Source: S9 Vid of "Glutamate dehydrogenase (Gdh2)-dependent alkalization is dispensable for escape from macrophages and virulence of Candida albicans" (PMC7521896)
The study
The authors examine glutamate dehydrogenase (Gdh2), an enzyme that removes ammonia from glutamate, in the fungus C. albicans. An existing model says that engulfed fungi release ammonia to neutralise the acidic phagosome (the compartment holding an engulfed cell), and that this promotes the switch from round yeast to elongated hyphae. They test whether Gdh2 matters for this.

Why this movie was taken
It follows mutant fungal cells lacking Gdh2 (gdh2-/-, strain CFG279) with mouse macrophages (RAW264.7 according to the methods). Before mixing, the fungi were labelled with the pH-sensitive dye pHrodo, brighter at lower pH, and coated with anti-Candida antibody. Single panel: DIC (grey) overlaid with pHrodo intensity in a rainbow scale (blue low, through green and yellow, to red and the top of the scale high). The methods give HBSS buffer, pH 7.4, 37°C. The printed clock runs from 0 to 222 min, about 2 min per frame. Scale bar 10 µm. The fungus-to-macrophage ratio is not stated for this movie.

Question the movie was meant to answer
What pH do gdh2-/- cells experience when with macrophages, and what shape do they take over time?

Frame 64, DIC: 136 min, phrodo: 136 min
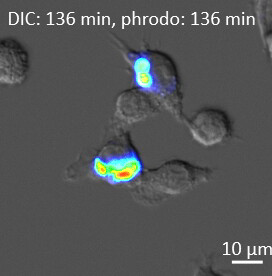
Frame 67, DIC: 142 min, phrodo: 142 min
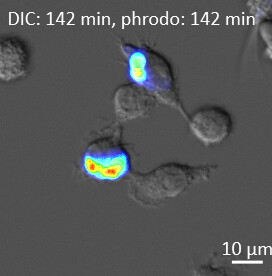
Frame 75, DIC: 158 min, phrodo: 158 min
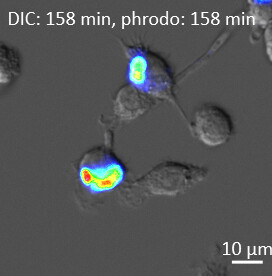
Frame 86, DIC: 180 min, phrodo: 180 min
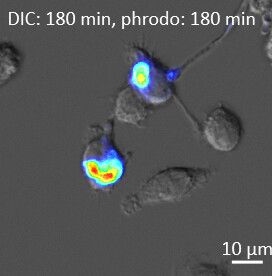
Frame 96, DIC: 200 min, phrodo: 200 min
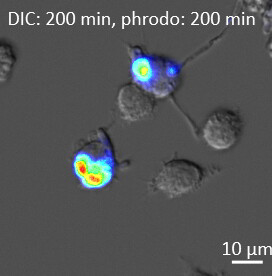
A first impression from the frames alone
A stiff rod may be a germ tube from an acidic phagosome that the macrophage later folds in. Frames: a stub at this margin at 130-142 min becomes a straight, blunt rod of about 6 µm by 154-160 min. Weak pHrodo signal enters its base at 166-184 min. The rod then leans along the cell edge and is gone as a separate structure by 208 min. From then the macrophage has an unusually straight side ending in a sharp corner lined by stronger pHrodo, still present at 222 min. Established: macrophages can fold engulfed hyphae. Inference: an internal stiff object would explain both the rod and the later angular outline, which would make this a rare gdh2-/- filament tied to strongly acidic yeasts. Against this, the rod does not lengthen after about 158 min, and a similar second projection retracted, so an actin-rich macrophage protrusion remains equally possible.

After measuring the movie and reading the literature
A trapped fungal filament swings back to host
In one macrophage holding mutant fungus, a short stiff rod sticks out and is then swung sideways by about 50 degrees until it lies flush with the cell edge; it is probably a fungal filament drawn back by the host cell, and one similar event is seen with normal fungus.

Identity cannot be tested directly: the movie has no wall or actin marker, and glare hides where the rod meets a yeast. What follows rests on one cell here and one in another movie.

The rod is real. By about 148 min a stub on the central macrophage has become a straight blunt rod standing 5-6 µm clear of the cell. Its width, 1.9-2.5 µm, matches three undoubted filaments (1.9-2.6 µm), but a short projection on the same cell measures 2.3 µm too, so width does not decide. Weak pHrodo enters its base at about 162-164 min, and at 188 min its edge continues into the cell.

It vanishes by turning. Tilt goes from -3 to -56 degrees between 188 and 208 min, whatever window is used. The yeast pair turns only from 33 to 39 degrees meanwhile, so the cell did not rotate. Yet the pair had turned by 33 degrees earlier (frames 82-90) while the rod hardly moved. Rod and yeasts move separately, so a fold in a joined filament is inferred. The first reader's late evidence is weaker than stated: the straight side lasts only to about 212 min, and the corner sits at the old second projection.

A wild-type cell in S8 does likewise: tilt 17 to 81 degrees in 10 min while its bright pHrodo mass stays within 8 degrees. S6 and S7 contain these same two cells. Four other rods that I followed stayed out, making 2 of 6 hand-picked rods. None of 6 pHrodo-negative macrophages had a lasting blunt rod at the sampled frames, but one rod-like process in S7 later forked like a macrophage process. Filaments are common in S7, so the mutant filament is not rare.

I put a fungal germ tube at 0.8, bending by the macrophage given that at 0.65, and both at about 0.5. A macrophage protrusion, or a pivot without folding, remain live.

The paper reports the filament, not the swing: S9 is titled hyphal induction, and Fig 6B outlines another filament that looks curved at 502 min, without comment. Figs 5, S7 and S8 add no folding. Folding of C. albicans by RAW264.7 and other macrophages was published in 2021 (PMC8053999) and extended in 2023 (PMC10581180). What is left is small: two short rods, one mutant and one wild type, swung in while pHrodo stayed bright.

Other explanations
1. Macrophage protrusion (about 0.18). For: second projection of equal width on the same cell; the S7 row 1 process looked like a blunt rod at frame 80 and forked by 98; ruffles at the rod tip. Against: straight for over 50 min, dye along it, inward continuation, turns rather than shortens, 0 of 6 pHrodo-negative macrophages with such a rod.
2. Germ tube that pivots whole, or is overtaken by the rising cell edge, without being folded (about 0.28). For: base hidden; yeast axis moved independently of the rod at frames 82-90; the corner is explained by the old second projection. Against: if joined to a yeast, about 50 degrees of turn needs a bend or hinge.
3. Drift, whole-cell rotation or compression (under 0.02): excluded by yeast axis, window test and the same frames in S7.
4. Rare filament tied to unusually acidic yeasts: rejected; filaments are common in S7.

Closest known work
Nearest: PMC8053999 (Immune cells fold and damage fungal hyphae, 2021; opened by passages). Live imaging shows macrophages including RAW264.7 folding C. albicans hyphae, often at septa, by actin and myosin. In one assay about 35% of internalised tup1 hyphae were bent or folded. Same: fungus, cell line, bending. Different: mutant, short rod, pHrodo label.
PMC10581180 (Cx43-mediated hyphal folding, 2023; opened by passages): folding in RAW cells, dependent on phagosome integrity.
PMC6134096 (2018; opened by passages): hyphae start in acidic phagosomes; explains the filament, not bending.
PMC11482207 (2024; abstract opening only): many hyphal apices in macrophages stop elongating.
Left as new: one gdh2-/- and one wild-type short rod swung in while pHrodo stayed bright.

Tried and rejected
Width as proof of fungal identity: rejected (second projection 2.3 µm). Late straight side and corner as proof of an internal rod: rejected. Yeast axis as proof of a joined, bending filament: rejected, because it also moved 33 degrees at frames 82-90 without the rod. 'Rare gdh2-/- filament': rejected. Yeast picking failed at S9 frame 93 and was unstable in S8, so the S8 base was re-measured from the bright pHrodo mass. Not possible: absolute pH from the rainbow scale, total filament length, a wall or actin stain.

